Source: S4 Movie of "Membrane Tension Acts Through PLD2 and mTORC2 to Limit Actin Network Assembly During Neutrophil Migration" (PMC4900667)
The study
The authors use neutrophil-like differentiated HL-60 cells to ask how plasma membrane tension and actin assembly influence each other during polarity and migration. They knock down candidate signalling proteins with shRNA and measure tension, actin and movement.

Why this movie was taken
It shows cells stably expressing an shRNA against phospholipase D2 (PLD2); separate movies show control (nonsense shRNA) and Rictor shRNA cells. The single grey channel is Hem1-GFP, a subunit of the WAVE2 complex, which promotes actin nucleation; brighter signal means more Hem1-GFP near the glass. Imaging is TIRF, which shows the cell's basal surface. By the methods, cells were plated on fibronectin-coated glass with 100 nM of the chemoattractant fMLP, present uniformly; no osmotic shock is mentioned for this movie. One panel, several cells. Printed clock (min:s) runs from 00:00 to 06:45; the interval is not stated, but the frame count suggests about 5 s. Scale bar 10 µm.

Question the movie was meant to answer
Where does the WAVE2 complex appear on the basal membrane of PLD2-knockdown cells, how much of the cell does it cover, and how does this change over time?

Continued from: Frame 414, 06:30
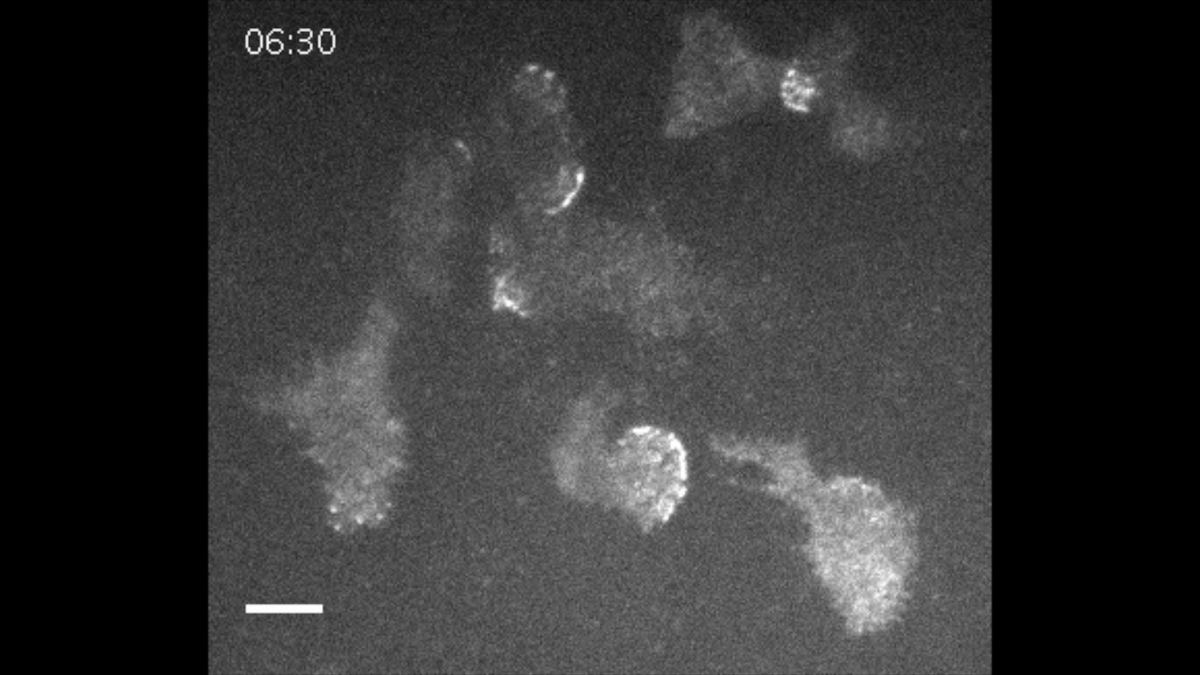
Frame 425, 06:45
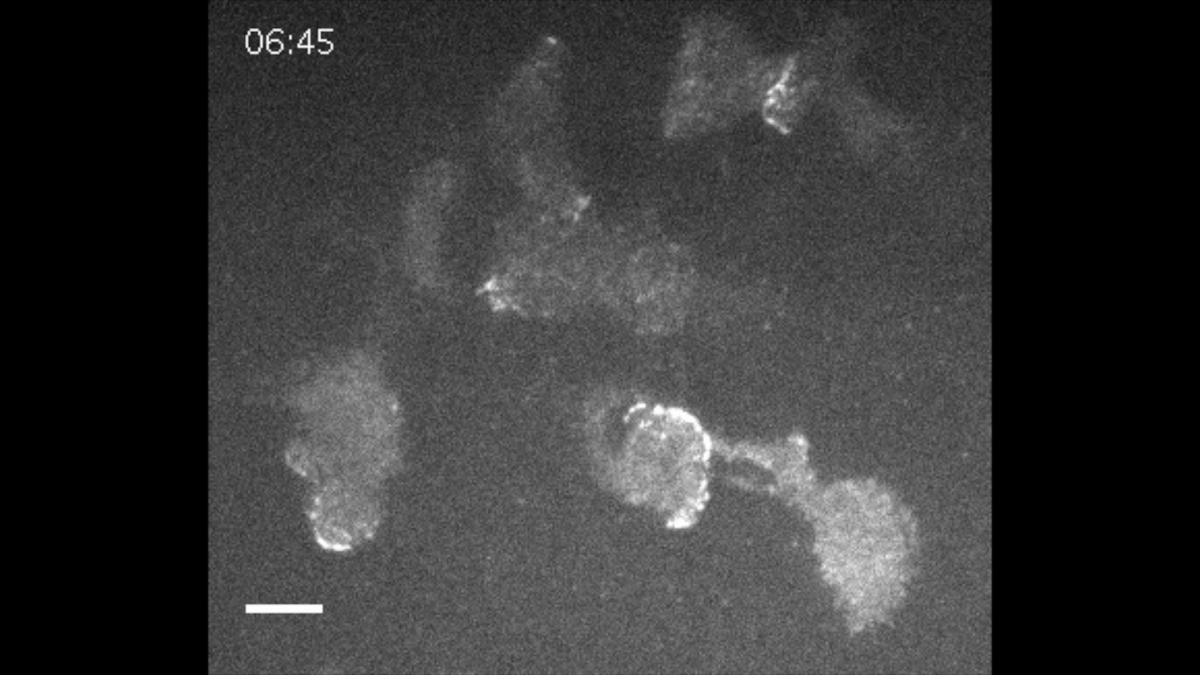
The lower middle cell completes its turn by consolidating WAVE2 at the edge and releasing it behind. Its Hem1-GFP margin beads at 06:35, then fuses along the upper flank into a smooth arc, with a separate dense cluster at the lower end. The edge gains about 3 µm, most interior puncta clear and the old body shrinks, so release has caught up. A shallow notch forms between the two stretches near the lower right cell's tail, perhaps from contact or the front beginning to split.

The left cell gathers its puncta into a thin line on a tip advancing over 2 µm as its opposite arm withdraws. The far upper right patch elongates into a folded line moving toward its neighbour while the far upper right cell's body dims behind, favouring its ownership. The upper left cell's two sites both shrink, with no clear winner. The central cell's far-margin cluster, already about a third of its 06:05 size, shrinks a little more, yet its tip sharpens and advances about 2 µm; a small WAVE2 patch is enough for brief, narrow protrusion.

Over this movie, PLD2-depleted cells show confined, renewable fronts, broad basal recruitment and, in two cells, basal waves that recur every 20–25 s; whether the balance is abnormal requires the control.

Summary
These neutrophil-like cells polarise by recruiting WAVE2 to a membrane patch, where it is known to promote branched actin, then releasing it. At 00:00 most cells already concentrate Hem1-GFP at one end. Individual lines last only seconds to tens of seconds: by 00:45 the central arc breaks into puncta, and by 02:15 several fronts have gone dark. Cells rebuild fronts by gathering puncta at one edge, as the lower middle cell does by 02:15. They turn by gaining WAVE2 on one flank and losing it on the other. That cell later recruits at two opposing sites (05:10), settles on one (05:40), forms a smooth arc about 15 µm wide (06:00) and turns through about a right angle by 06:45. Local reinforcement followed by actin-dependent inhibition, as shown in dHL60 cells [PMC8185649], probably explains this. Three cells also recruit broadly. The upper middle cell's base flashes about every 20 s, most clearly from 01:35 to 03:55. The central cell's base flashes every 25 s at 02:40, 03:05, 03:30 and weakly at 03:55, then again at 04:55. The lower right cell first advances nearly 4 µm behind an edge line (00:00–00:15), loses the line, withdraws that end by 01:05, and then carries shifting basal patches with little advance.

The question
In PLD2-knockdown cells, WAVE2 appears mainly as lines, caps or puncta at one margin, usually covering a small part of the footprint (00:00, 02:15, 06:45). These sites move, fragment, disappear and re-form within seconds to tens of seconds. Some cells briefly hold two sites (02:00, 05:10), and the upper middle, central and lower right cells at times recruit across half or more of the base (01:20, 02:35, 02:40, 03:30). The movie answers location and timing clearly but coverage only partly, because expression, glass contact and overlapping cells affect the signal. The paper's control movie shows the same short-lived, one-sided lines and puncta, with no obviously narrower fronts, but no cell there flashes as strongly and regularly as the upper middle cell. With one field each, this cannot settle whether PLD2 loss widens recruitment, and neither movie measures tension.

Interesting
1. Two cells' bases flash at steady intervals of their own, about 20 s in the upper middle cell and 25 s in the central cell, and several flashes visibly sweep across the base. This suggests an excitable or oscillating wave with a recovery period set within each cell; waves of Hem1 with excitable behaviour are known on the neutrophil's lower surface [PMC10332813]. I am confident of the rhythm, since empty background lacks it, but not that PLD2 loss causes it. Imaging Hem1 with a uniform membrane marker and a Rac activity reporter, in many control and knockdown cells, would test it.

2. The lower right cell moves its edge when WAVE2 lies at the margin (00:00–00:15, 05:10) but hardly at all while it recruits broadly. Basal WAVE2 there may make actin that does not push the edge, or be poorly activated. I am confident of the mismatch but not the cause. Imaging F-actin and Arp2/3 alongside Hem1, with expression matched to controls, would separate these.

3. Edges advance about 2 µm while continuous WAVE2 lines break into puncta or shrink to a small cluster (00:45, 01:30, 06:45). Existing actin or scattered WAVE2 may sustain brief protrusion. Confidence is moderate, as WAVE2 outside the TIRF field is invisible. Rapid optogenetic removal of WAVE2, or acute Arp2/3 inhibition, would show how long edges keep moving.

